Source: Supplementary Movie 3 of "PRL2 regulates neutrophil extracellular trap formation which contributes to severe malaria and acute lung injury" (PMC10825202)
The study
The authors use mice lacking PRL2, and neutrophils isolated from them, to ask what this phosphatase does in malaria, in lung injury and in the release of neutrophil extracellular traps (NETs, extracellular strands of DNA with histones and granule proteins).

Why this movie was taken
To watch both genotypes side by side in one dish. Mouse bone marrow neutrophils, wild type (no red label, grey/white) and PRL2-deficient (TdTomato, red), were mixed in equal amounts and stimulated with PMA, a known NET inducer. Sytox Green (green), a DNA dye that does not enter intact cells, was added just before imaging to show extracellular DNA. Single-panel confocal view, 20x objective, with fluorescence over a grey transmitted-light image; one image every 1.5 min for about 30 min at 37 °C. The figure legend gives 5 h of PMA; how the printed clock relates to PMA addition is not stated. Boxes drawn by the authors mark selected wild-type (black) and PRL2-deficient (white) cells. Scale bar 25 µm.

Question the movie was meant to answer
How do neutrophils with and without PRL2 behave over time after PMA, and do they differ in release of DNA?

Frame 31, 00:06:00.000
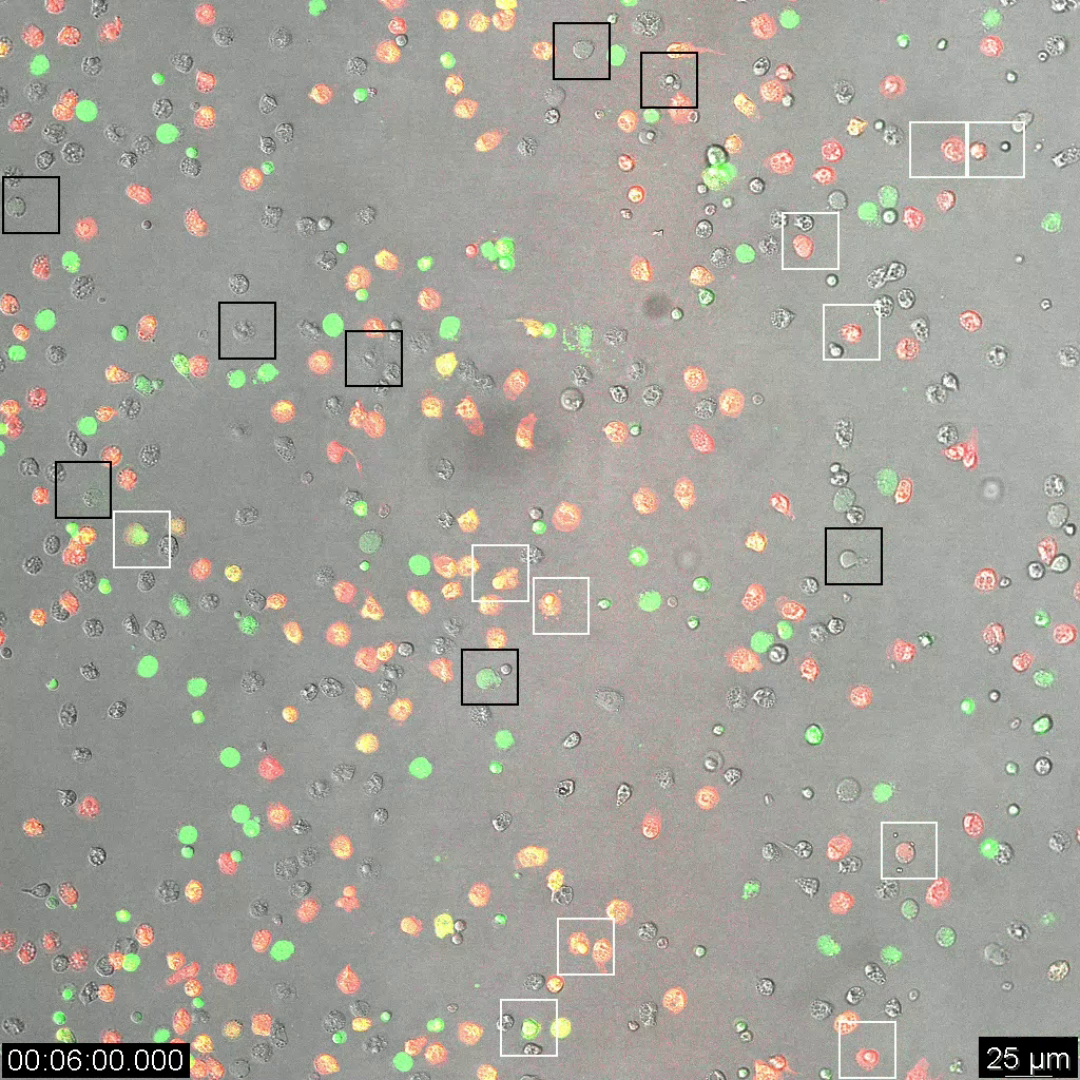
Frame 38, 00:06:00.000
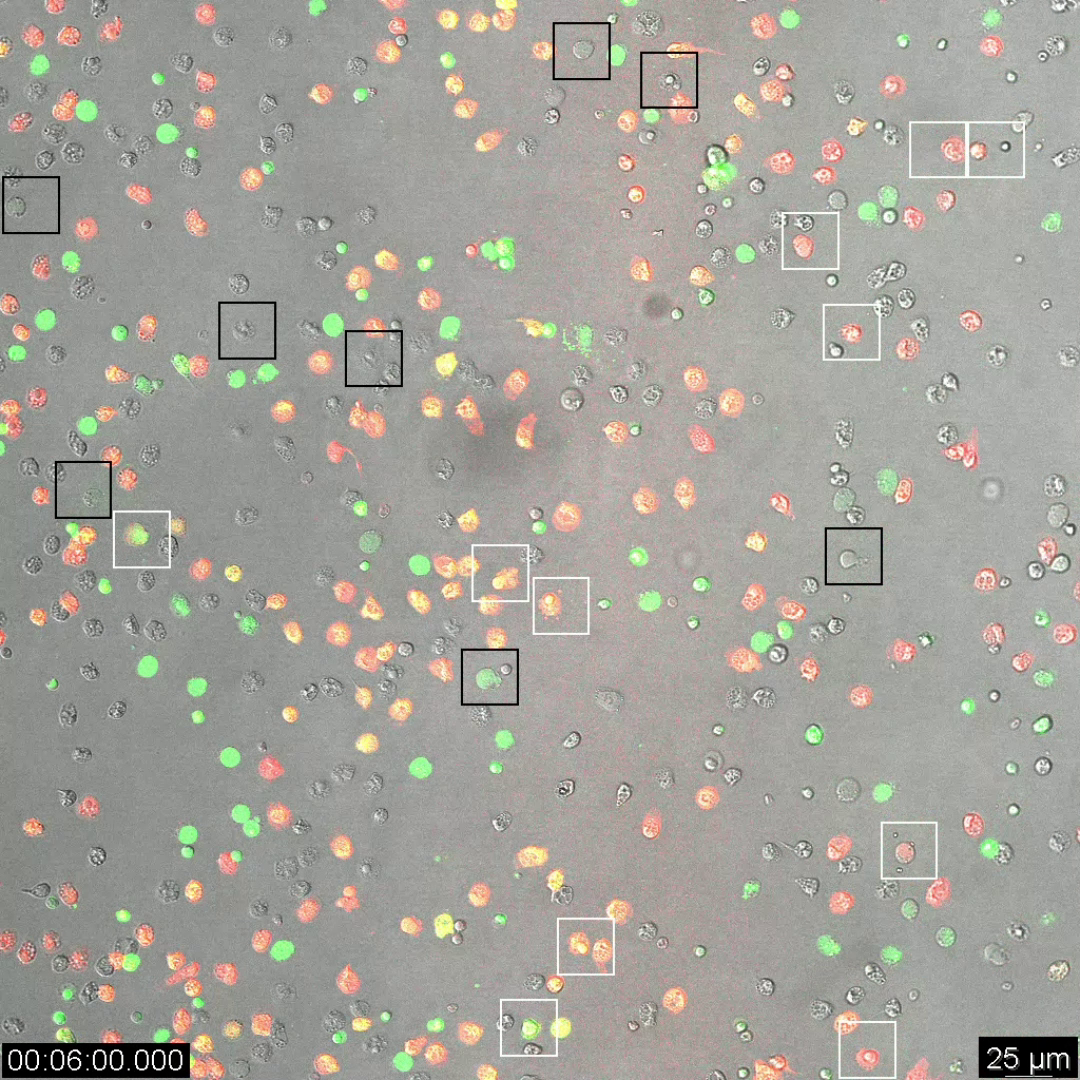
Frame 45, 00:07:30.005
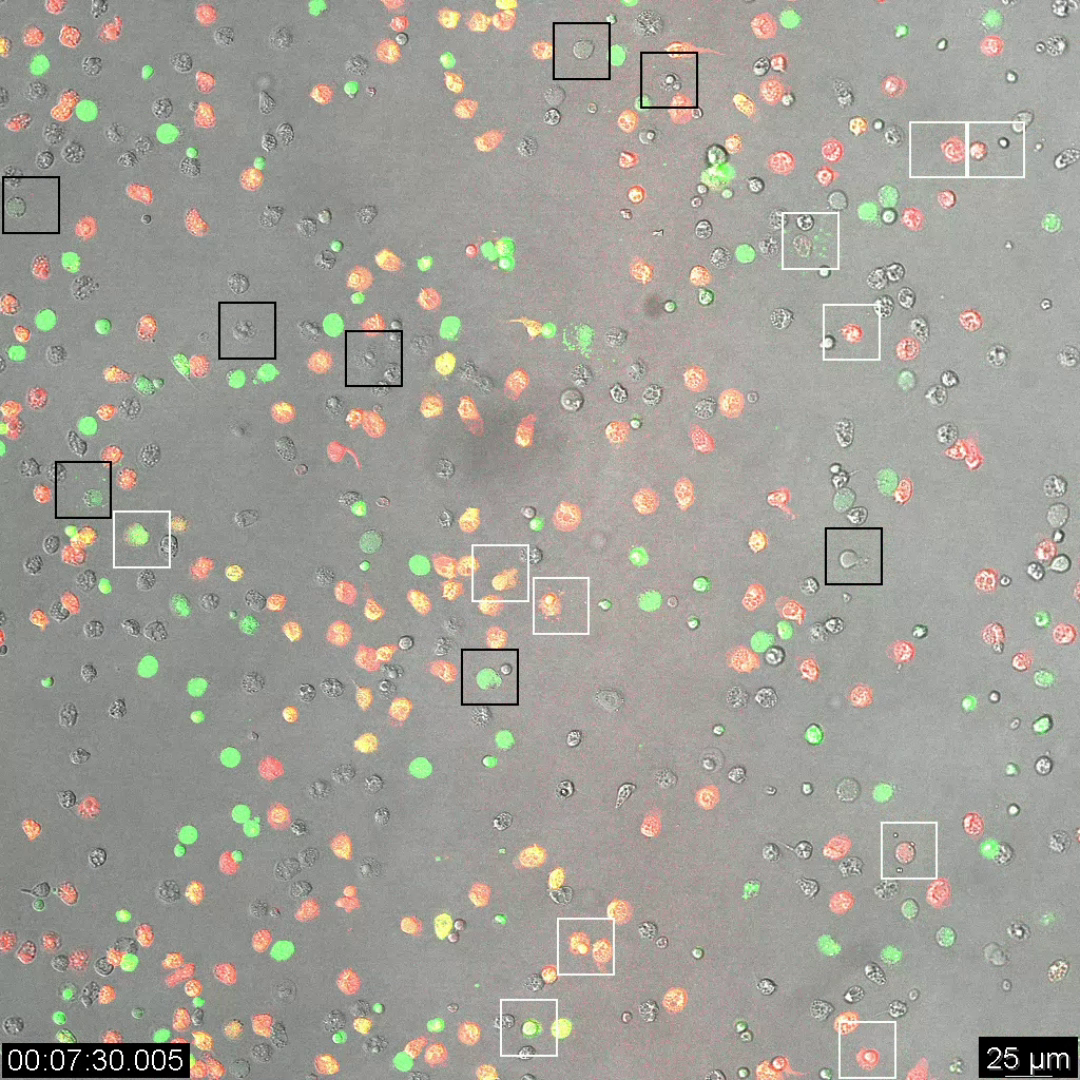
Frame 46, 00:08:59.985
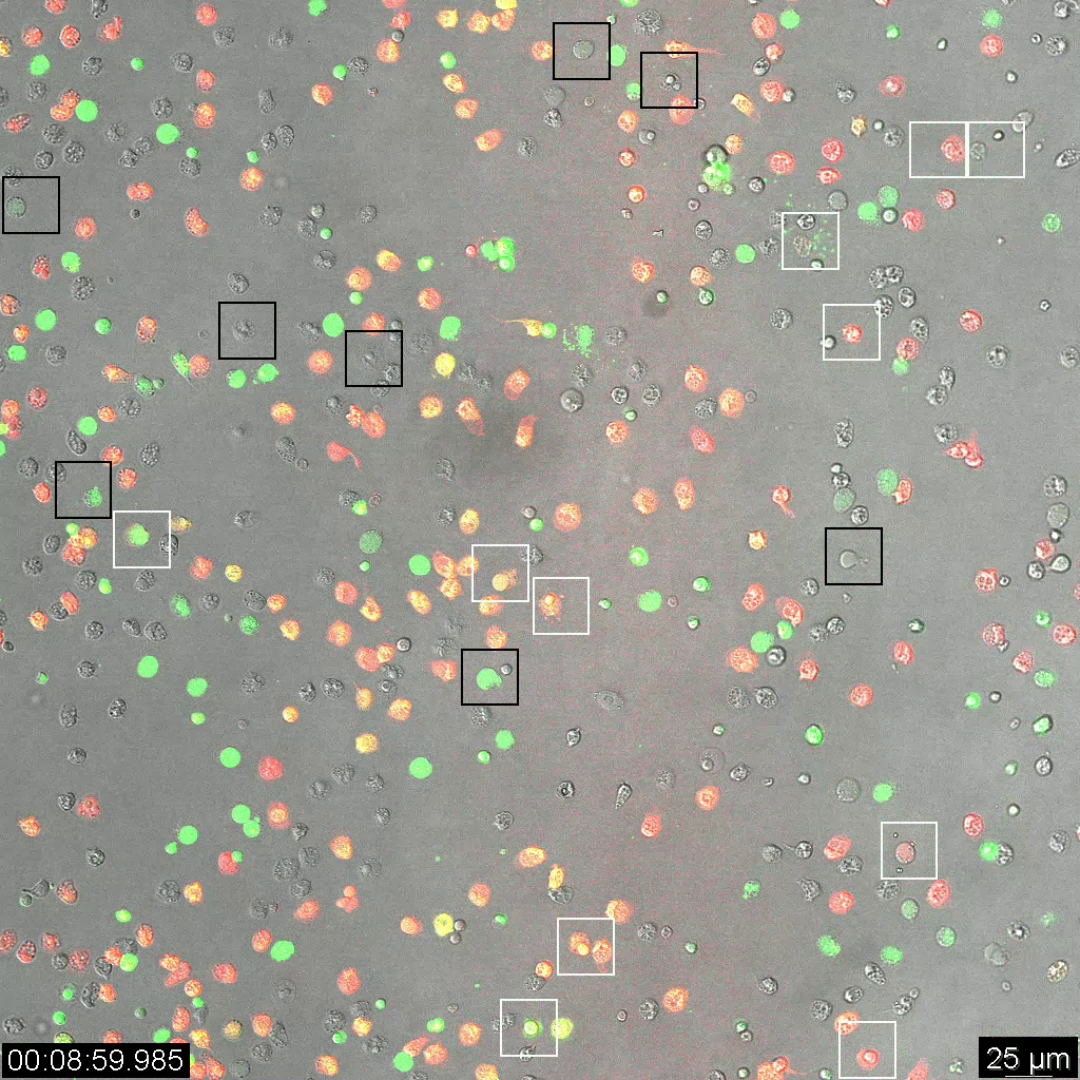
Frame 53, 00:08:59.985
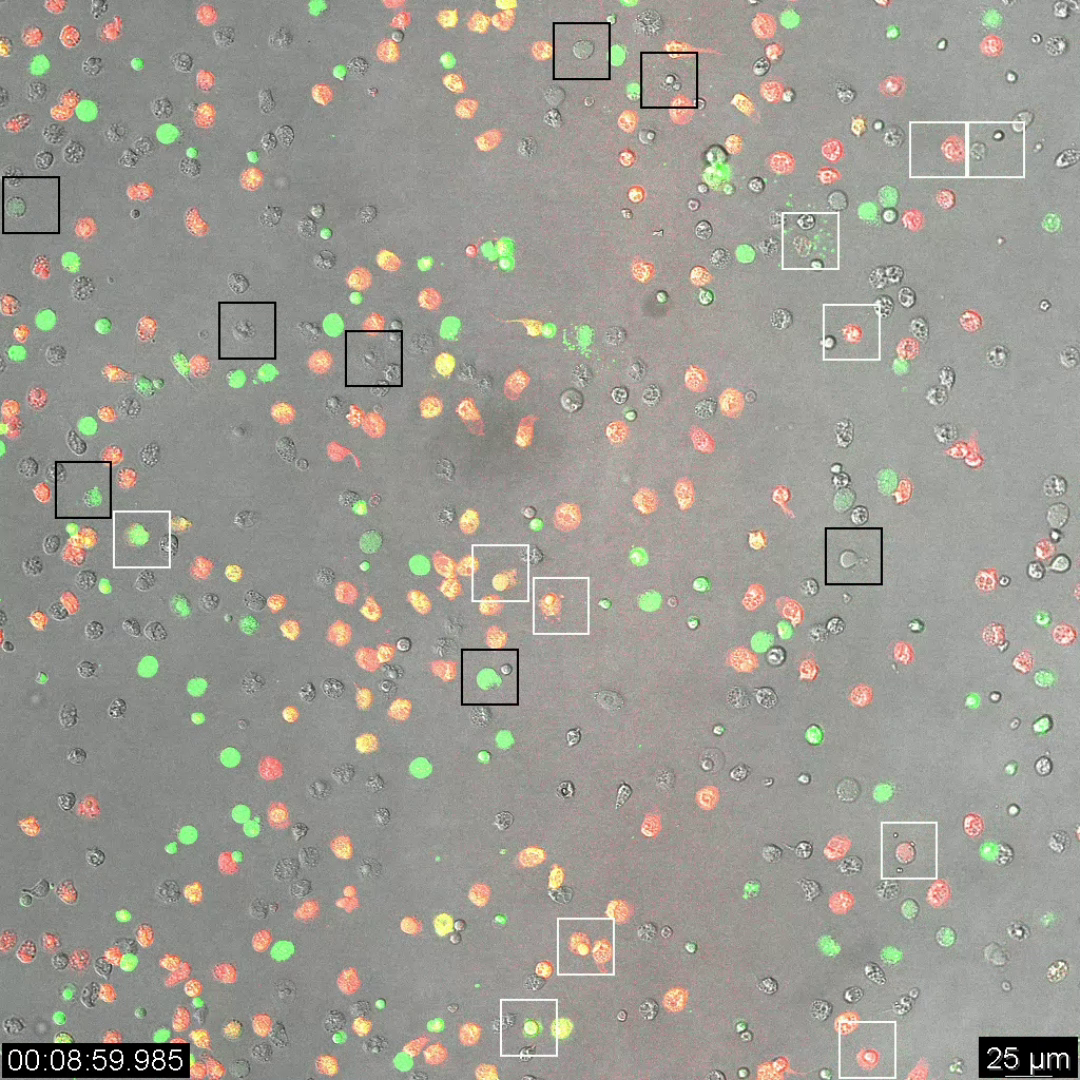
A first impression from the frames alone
Small Sytox-positive bodies travel steadily in a shared direction while large Sytox-positive discs stay fixed. Seen: a small, bright Sytox-positive body is visible by about 6 min touching a larger Sytox-positive disc that had no such neighbour in earlier sheets. It then moves away toward the left and upward by several cell diameters before the end. At least two other small bodies take broadly the same heading over shorter distances, and one at the far left moves and then nearly stops. Surrounding discs and intact cells hardly shift. Inference: these could be dead bodies or DNA-containing fragments rolling in slow convection. They could also be fragments shed by the disc, cargo carried by a poorly visible neutrophil, or bodies that still move despite dye access. The shared heading favours flow, while the unequal speeds and the stop suggest intermittent adhesion. The notes treat compact bright objects as static dead cells. Moving ones would also bias counts of new Sytox-positive cells.

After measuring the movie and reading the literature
Loose cells drift together over fixed neutrophils
In one dish of stimulated mouse neutrophils, small loosely attached bodies, some stained by a DNA dye and some not, slide slowly the same way across the whole field while attached cells stay put, which is best explained by passive drift rather than by crawling or shedding, although no bead control exists to prove it.

No beads, unstimulated dish or actin inhibitor are available, and a test for synchronous step changes was not significant (p = 0.26). The cause of the motion is therefore inferred.

What is seen is clear. Most neutrophils stay fixed to the glass while some small bodies glide toward the upper left. The file holds 20 distinct images, registered to within 0.6 px. Nineteen of 181 Sytox tracks are movers, all heading up-left at 0.9-4.3 um/min. None of 61 large Sytox-positive objects moved faster than 0.8 um/min, against 15 of 63 smaller ones; most small ones also stayed put.

The first reader saw part of a larger pattern. It covers the field: in transmitted light, 26 of 27 strict tracks fall in one 50-degree sector, against at most one when frames are shuffled. It does not need Sytox: seven tracks that look unstained and eleven well-stained ones do not differ in speed (3.25 and 3.19 um/min) or heading, though differences under about 0.95 um/min would be missed. One red PRL2-deficient body goes the same way.

The clearest body did not come from the disc. At time zero it is already separate and faintly stained; it slips round the disc and finishes 77 um away. At 7-8 um it is the size of a small cell, not a fragment.

The best explanation is passive drift of weakly attached bodies, held up at attached cells. In its favour are the shared heading, the similarity of stained and unstained tracks and the fixed surroundings. Against it are unequal speeds, the missing synchrony, and a few movers with lobed or changing outlines. Crawling is unlikely but untested. Whether the bodies are dead, and whether convection, evaporation or tilt moves them, is unknown.

One practical consequence: one drifting Sytox-positive body enters an author-drawn wild-type box at about 16.5 min and settles on the boxed cell, which itself stains only weakly. Whether it affected the count is unknown.

The paper's passages do not mention drift, but Fig. 4d shows one such body shifting. Supplementary Fig. 5 has only stills, and the other movies are intravital. Small non-adherent DNA-positive cells in marrow neutrophil assays are described (PMC13012954), and floating of non-adherent cells is known (PMC6706139). Only this movie's heading and speeds are new: an ordinary assay nuisance.

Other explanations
1. Shed from the Sytox+ disc: refuted for the one key example, which is separate at 0 min; other bodies were not traced to an origin. About 1%.
2. Carried by a poorly visible live neutrophil: no carrier seen in the crops. About 2%.
3. Directed crawling of living or dye-permeable cells. For: persistent paths, a few um/min is plausible, some irregular outlines. Against: stained and unstained tracks move alike. About 8%.
4. Stage drift, or different objects entering focus: excluded by registration, fixed neighbours and followed bodies. Under 1%.
5. Counting bias (separate issue): 1 Sytox+ mover enters black box B1 at about 16.5 min and ends touching the boxed fixed cell, whose own green rises only from about 0-7 to about 20, against about 5 to 67-78 in the next box. How the authors scored it is unknown; bias is possible, not shown.

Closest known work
PMC13012954 (opened at passages): marrow neutrophil NET assays contain small, non-adherent, DNA-positive cells at time 0, interpreted as necrotic. Same: small, dye-positive bodies that can confuse NET counts. Differs: no drift measured in the passages read. 
PMC6706139 (opened at passages): non-adherent Jurkat cells float through an imaging dish unless held by an agarose pad. Same: passive movement. Differs: not neutrophils.
Left as new: only the heading and speeds in this one movie.
PMC6781793, PMC5423591, PMC10285529 (opened at keywords): no relevant passage found. PMC13105093 and PMC13419584 (abstract openings only): cytoplasts and anuclear motile neutrophils; not matched, as many movers here keep DNA stain.

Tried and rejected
Loose transmitted-light tracking: 51 movers but 18-31 in shuffled nulls, so not used. An automatic split into 12 stained and 12 unstained tracks was replaced after image checks by 11 and 7, because refractile and faintly stained bodies were called unstained. Step synchrony: not significant. Stage drift and budding: rejected. Convection searches gave only the agarose-pad paper.

